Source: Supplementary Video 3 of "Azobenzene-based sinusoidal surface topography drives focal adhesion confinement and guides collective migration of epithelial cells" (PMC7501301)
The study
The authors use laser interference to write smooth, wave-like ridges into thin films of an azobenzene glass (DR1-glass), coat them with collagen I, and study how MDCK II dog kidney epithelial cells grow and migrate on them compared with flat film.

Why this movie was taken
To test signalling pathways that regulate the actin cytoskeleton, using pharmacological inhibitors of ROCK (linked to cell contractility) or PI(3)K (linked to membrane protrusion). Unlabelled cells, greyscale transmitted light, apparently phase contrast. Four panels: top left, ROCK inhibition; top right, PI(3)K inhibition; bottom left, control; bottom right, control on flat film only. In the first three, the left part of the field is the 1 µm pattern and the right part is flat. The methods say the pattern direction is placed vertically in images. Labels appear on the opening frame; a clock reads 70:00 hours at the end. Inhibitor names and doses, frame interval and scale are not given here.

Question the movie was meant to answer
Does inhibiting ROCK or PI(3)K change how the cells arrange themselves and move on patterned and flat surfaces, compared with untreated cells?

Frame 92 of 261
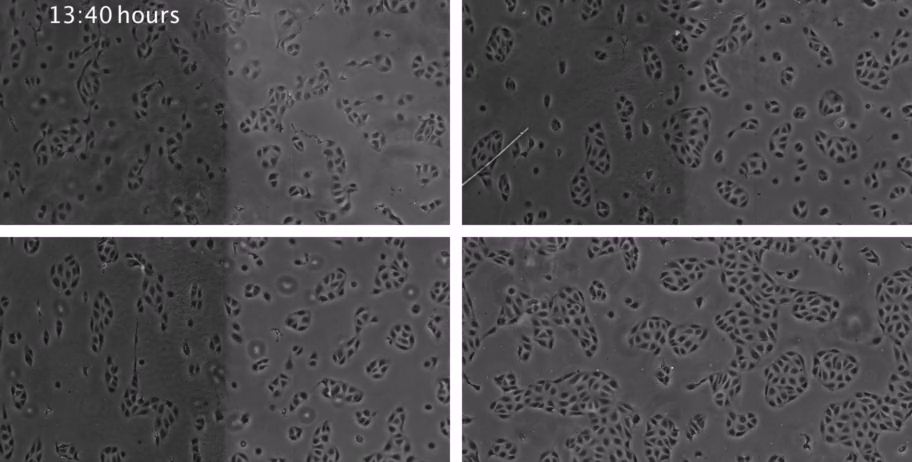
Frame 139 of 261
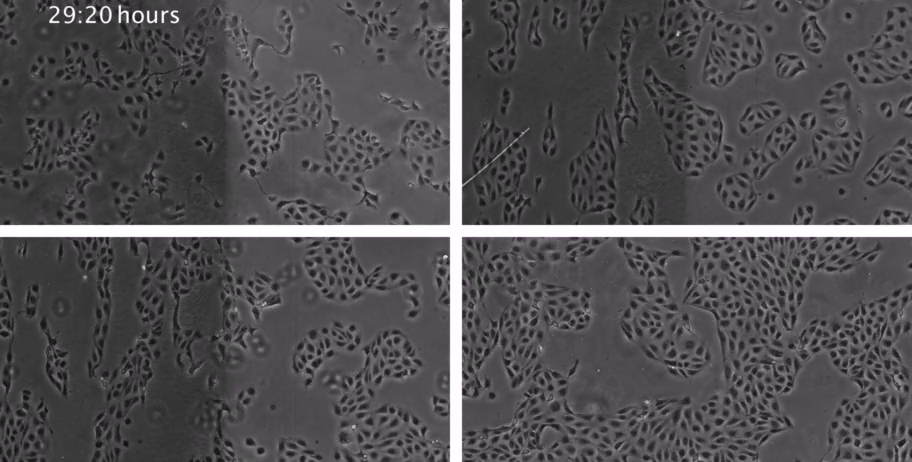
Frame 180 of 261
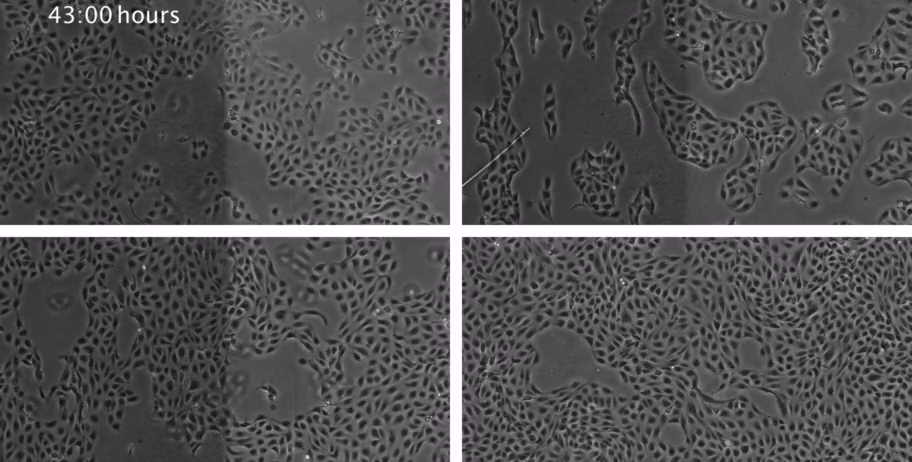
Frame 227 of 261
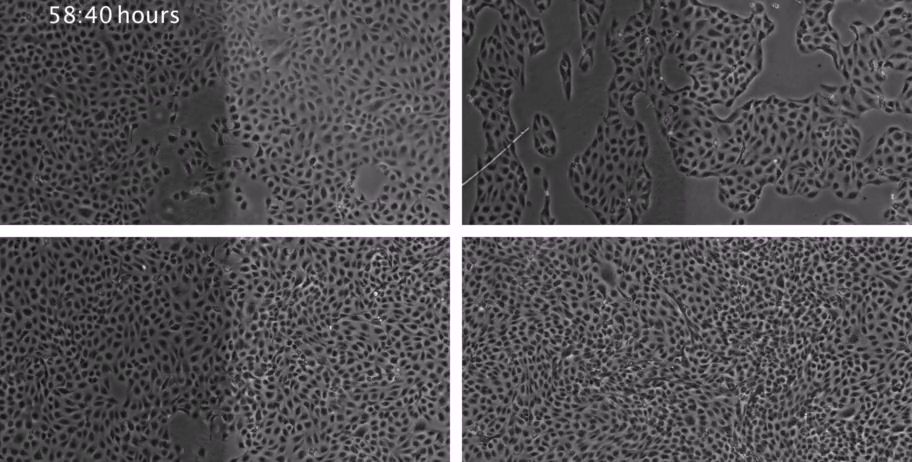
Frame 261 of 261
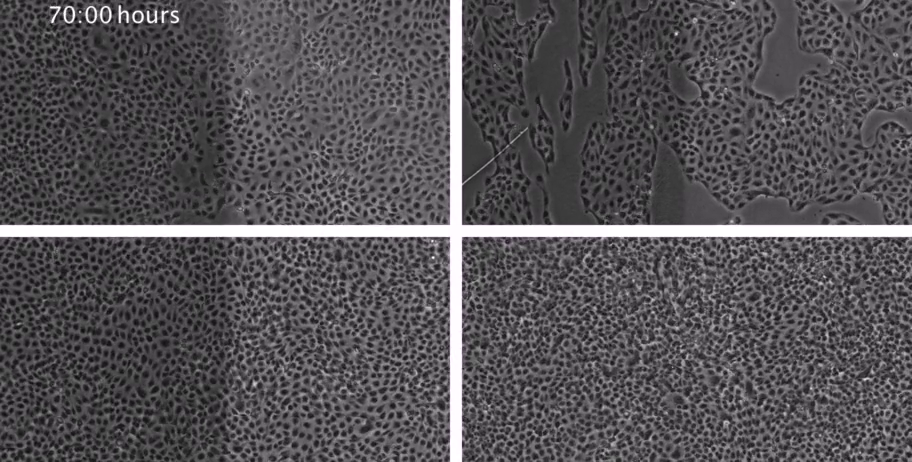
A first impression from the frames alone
Cells in the closed ridge sheet keep moving along the ridges after their outlines look rounded. Seen: strands and elongated cells are gone by about 52:40 and the sheet becomes a cobblestone. Measured in the notes: movement remains about 1.5 times greater along than across the ridges through 70:00, against almost none under ROCK inhibition. Inference: basal adhesions or cryptic lamellipodia may still read topography hidden by the packed cell bodies, with contractility needed to turn it into movement. Motion guidance and cell shape would then be separable. Residual drift, or a boundary effect from the flat sheet, could mimic part of this.

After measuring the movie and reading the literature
Late ridge-guided movement: real, weak, barely replicated
In one filmed field of kidney cells on fine ridges, cells in the nearly closed sheet still moved somewhat more along the ridges than across them, but the bias fades as the sheet packs, ends close to what flat film can show by chance, and cell-shape alignment fades alongside it.

Do MDCK cells on 1 um ridges keep moving along them once the sheet packs and outlines no longer show the ridges? The decisive tests, a rotated border, basal labels and inhibitor after confluence, are not in these movies, and the round-cell test was run in one control field only.

I tracked dark cell bodies in every panel. In the untreated ridge half, 1 h displacement after drift removal was 1.70 times larger along than across ridges at 55-60 h, 1.38 at 60-65 h and 1.26 at 65-70 h; the adjacent flat half gave 0.88, 1.06, 0.86. Removing neighbour motion left 1.26, 1.17, 1.21. Optical flow agreed. The bias is real but ends near 1.25, not 1.5. That final value is not clearly beyond chance: flat areas elsewhere reach 1.20-1.33 at times.

The shape statement needs correction. Body alignment is still 0.23 at frames 209-216 and reaches 0.07 only at 258; coherency reaches zero near 69 h; gaps remain at frame 231. A closed, unaligned sheet exists only for the last hours.

Round bodies on control ridges (827, 542, 513 observations, cells recurring) showed 1.41, 1.33, 1.30, or 1.15, 1.14, 1.19 without neighbour motion; round bodies on adjacent flat and on ROCK ridges gave 0.82-1.05. Orientation balancing left 1.21-1.36, locally 1.09-1.14, one interval including no bias. Visible body shape may not be the whole story, but the body is not the basal outline, the round class keeps slight alignment, and elongated cells follow their own axis.

Population bias repeats in 2 of 2 measurable 1 um movies; the round-cell result was not tested there. A border contribution in the last 10 h remains possible.

ROCK does not place contractility after sensing: those cells were less aligned from the start and weakly biased before confluence, and by optical flow their neighbour-subtracted bias equalled control at 50-60 h.

The paper's Fig. 2c,e already plots lasting coherency and weak late velocity order; its text says ROCK inhibition abolished directional migration. Fig. S7, showing this experiment, was available to me only as caption. Endothelial sheets on grooves stream along them while elongated (PMC9120158); the cited ARPE-19 study was not found.

Verdict: modest contact guidance fading in a crowding sheet, largely visible in the paper's plots. The round-cell comparison is a small, single-field lead; its cause is untested.

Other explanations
1) Stage drift or whole-sheet flow. Against: subtracted, and adjacent flat shows no bias. Shared streaming does supply part: removing neighbour motion cuts 1.70 to 1.26 at 55-60 h. About 5% as full cause.
2) Chance, field-to-field streaming. For: flat fields reach 1.20-1.33 at times, and there is one control ridge field. Against: consistent sign in every window and in movies 1 and 2. About 25% for the 65-70 h value, low before.
3) Border effect. For: at 60-70 h the bias spills about 50 px onto flat (1.26, local 1.24) and is weak at far left (1.12, local 1.09). Against: 1.56 (local 1.28) in strip 104-152; borderless ridge field shows bias at 50-60 h. A rotated border was not available. About 10-15% for the last 10 h.
4) Residual elongation hidden in packed outlines. For: alignment 0.15-0.23 until about 65 h; round class still aligned 0.09-0.11. Against: orientation balancing leaves 1.21-1.36 (local 1.09-1.14). About 50% as explanation of the apparent separation.
5) Gap closure along vertical gaps. For: gaps until after frame 231. Against: bias at 65-70 h, movie 1 later. About 15% as main cause at 50-62 h.
6) ROCK contrast as proof that contractility acts after sensing. Not supported: lower shape alignment from the first measured frames, weak motion bias already at 20-40 h (1.37, 1.27), local optical-flow bias equal to control at 50-60 h, drug present throughout, one field, lower density (424 vs 517 bodies at frame 258).

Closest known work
Nearest paper opened: PMC7501301 (source), same cells, ridges and quantities at population level; it plots late velocity order and coherency but not motion against shape cell by cell.
Nearest independent paper opened: PMC9120158 (passages read), confluent endothelial monolayers on 5 um grooves stream in antiparallel tracks; same guided motion in a closed sheet, but elongated aligned cells and larger grooves.
What is left as new: only the round-body, shape-balanced comparison, in one field.
Abstract only: PMC3504005, corneal epithelial sheet on silk ridges, individual cells in the sheet guided; PMC11059169, stress and body axes misaligned in confluent layers, no ridges mentioned; PMC8784505, cryptic lamellipodia in MDCK motility, no ridges mentioned.
Not found: an ARPE-19 study on a 1 um sinusoidal surface in dense sheets, cited in the source Discussion (search). It could already hold this result.

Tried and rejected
Rejected: bias of 1.5 to 70 h; loss of shape alignment by 52:40; repeated frames or strong block artefact. Not excluded: border contribution and field-level chance in the last hours. Lags of 1 and 3 frames agree; control 9-frame output was truncated and unused.
Other measurements against the reading: movie 1's 1 um coherency rises (0.13 to 0.24) while its motion bias falls (1.47 to 1.22), so shape does not generally fade before motion (ridge texture might add to it); the flat half of its 2.8 um panel reaches 1.33, above the ridged 1.28, at 70-84 h; round bodies on PI(3)K ridges are biased too (1.19-1.38), but that sheet is open. The supplement was partly read before measuring, so the ROCK expectation was not blind.

